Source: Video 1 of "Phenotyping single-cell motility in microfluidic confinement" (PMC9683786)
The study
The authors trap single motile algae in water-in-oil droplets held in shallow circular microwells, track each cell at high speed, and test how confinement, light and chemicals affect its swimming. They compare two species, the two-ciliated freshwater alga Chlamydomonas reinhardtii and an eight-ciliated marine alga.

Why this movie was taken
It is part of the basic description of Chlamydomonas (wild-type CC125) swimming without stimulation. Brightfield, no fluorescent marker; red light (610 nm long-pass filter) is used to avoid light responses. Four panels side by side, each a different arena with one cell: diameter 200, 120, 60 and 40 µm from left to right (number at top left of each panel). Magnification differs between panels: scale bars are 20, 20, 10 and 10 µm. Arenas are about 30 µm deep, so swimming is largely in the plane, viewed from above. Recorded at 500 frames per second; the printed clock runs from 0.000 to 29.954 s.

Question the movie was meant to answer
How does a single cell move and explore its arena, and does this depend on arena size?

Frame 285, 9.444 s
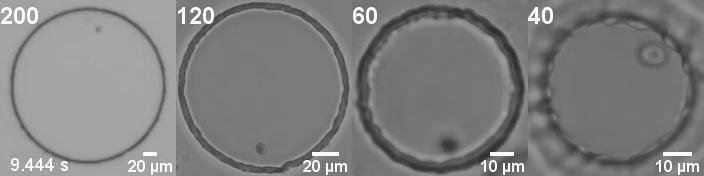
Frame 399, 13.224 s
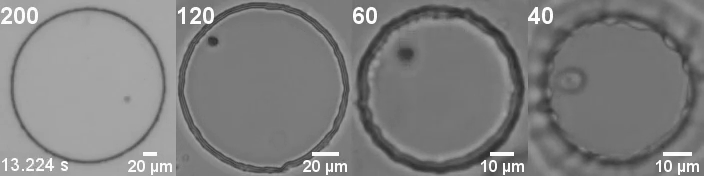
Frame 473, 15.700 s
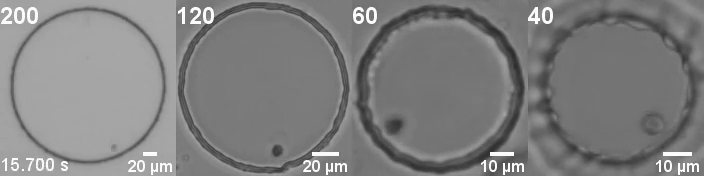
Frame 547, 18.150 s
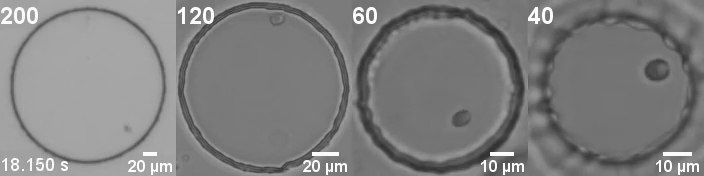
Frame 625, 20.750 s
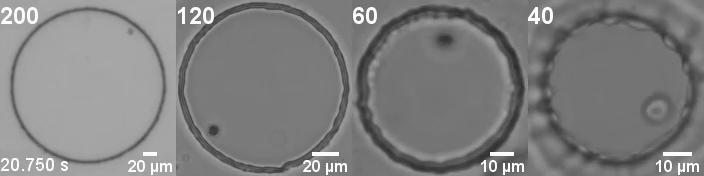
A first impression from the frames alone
The cell stalls three times at nearly the same stretch of wall. Seen: the slow spells at about 6.9-8.8 s, 15.4-16.5 s and just before 28.35 s all fall within about 5-10 µm of each other along the wall, although the cell arrives clockwise, anticlockwise and clockwise. The body is mostly dark and blurred there. Inference: a local feature such as a wall bump, a corner with the roof or floor, a sticky patch or trapped material may hold the cilia or body. If so, part of the pausing and reversing comes from the site, not from the cell or arena size. The cell also passes this sector without a long stall.

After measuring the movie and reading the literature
Two long stalls at one wall stretch
One swimming alga in a 60 µm chamber lingered on two of five passes near the same bit of wall, but it slows at walls all around the chamber, one of the lingers was partly swimming in depth, and whether the wall itself held it could not be tested.

The test that would settle this, another cell or a longer track in the same well, cannot be run with the published movies. What follows is one cell in one 60 µm arena for 30 s.

The alga was said to stall three times at one stretch of wall, as if something there held it. Tracking confirms two long stays at the lower left, about 215-235°, out of five visits. They are the two longest of 59 sector visits (2.06 and 2.20 s; longest elsewhere 1.13 s). The cell came in clockwise and reversed the first time; it came in anticlockwise and carried on the second. The third event is not a stall: net speed stayed above 11.9 µm/s, and 17 of 24 speed dips in the track are deeper.

The cell slows every second or so at positions all around the arena. Is it surprising that two of the longest slow spells fall together? Random rotation of slow episodes gives p from 0.01 to 0.22 depending on threshold and window, for a site picked after looking. The same test finds a simulated sticky sector only 22-72% of the time, so a real site is neither shown nor excluded. In another well, two of three clips show similar clumping, but the slowest sector moves between 0, 20 and 40 min.

What the cell does during its stays does not look like being firmly held. In the first it loops several micrometres off the wall and returns. In the second it passes from dark blur through focus to a pale ring, so it is changing depth while seeming nearly still from above. That does not explain the first stay or slow spells in general, and removing it leaves p at 0.07. Being dark and blurred does not mark the site. The measured rim is no more irregular here than at two other places with only short dips nearby, although a small scallop is visible by eye. Adhesion is unlikely but not excluded: the droplet interface carries surfactant and red light weakens adhesion.

Against my reading, speed outside the sector hardly falls near the wall (24 µm/s at the rim, 27 inside), while inside the sector it is 8 µm/s, although the sector was chosen for its stalls.

The paper already plots slow turns at walls, slow frames near the rim in 60 µm traps and frequent tumbles. The position maps I opened are averages and would hide a site. The best reading is ordinary wall turning with a chance repeat (about 65%); the cause itself is untested. The useful caution, from one event, is that in-plane speed can score swimming in depth as a stall.

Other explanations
1. A local wall feature (bump, scallop, trapped material) prolongs contact: about 20%.
For: the two longest of 59 visits, from opposite directions; p 0.01-0.22; a small scallop seen by eye near 215-218°.
Against: 3 of 5 visits are not long (1 of those interior); measured inner-edge residual in the sector (up to 0.7 µm) is no larger than near 180-183° and 93° (1.0-1.2 µm), where dips nearby (about 192-196° and 83°) are short; the cell loops off or moves in depth. Untested: no wall profile in depth, no second cell in the well.
2. Roof or floor corner trapping: about 10%. The first long visit stays at one dark-defocus level, so it is compatible; but the cell is at that level over much of the perimeter without stalling, and the second visit leaves that level.
3. Ciliary adhesion to a sticky patch: about 5%. Against: surfactant-stabilised water-in-oil droplet, so probably a liquid interface (inference from Methods); red light lowers flagellar adhesion but does not abolish it (PMC7759384, 671 nm); no fixed pivot seen.
4. Duplicated or spliced frames: unlikely. No consecutive kept frames are identical in any panel and the cell keeps moving within the slow spells.

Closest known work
Nearest: PMC9683786 (opened): same movie; slow wall turns and tumbles plotted for whole traps. What is left as new is only the unproven idea of a wall site, from 2 long visits in one cell.
PMC8758135 (opened): Chlamydomonas between plates; contact friction cuts speed in 10 µm gaps, 122 µm/s in 30 µm gaps; whole-chamber confinement, not a local site.
PMC10206458 (opened): Paramecium contact durations at pillars (fitted maximum 0.44 s); cites Chlamydomonas scattering from flat and curved walls; different organism, no repeated site.
PMC7759384 (opened): flagellar adhesion force is lower in red than in blue light; argues against a sticky patch.
PMC8115209 and PMC3557090 (Chlamydomonas wall rebound, ciliary contact scattering; from the reference list of PMC10206458): tried, not in the open collection, not read.

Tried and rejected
- Three stalls: rejected, two.
- Defocus or end-on orientation as a general cause of slow spells: rejected; depth change applies to 1 of the 2 long visits.
- Wall proximity alone as the cause: not supported; outside the sector net speed is similar at all radii.
- A larger wall bump at the site: not found in the edge profile; only a small scallop by eye.
- A persistent site in another well: not seen in Video 3.
- 40 µm panel as a control: ring-shaped images made centroids jump, not used.
- Segment-shuffle null: not informative about cause, as it preserves long pauses.

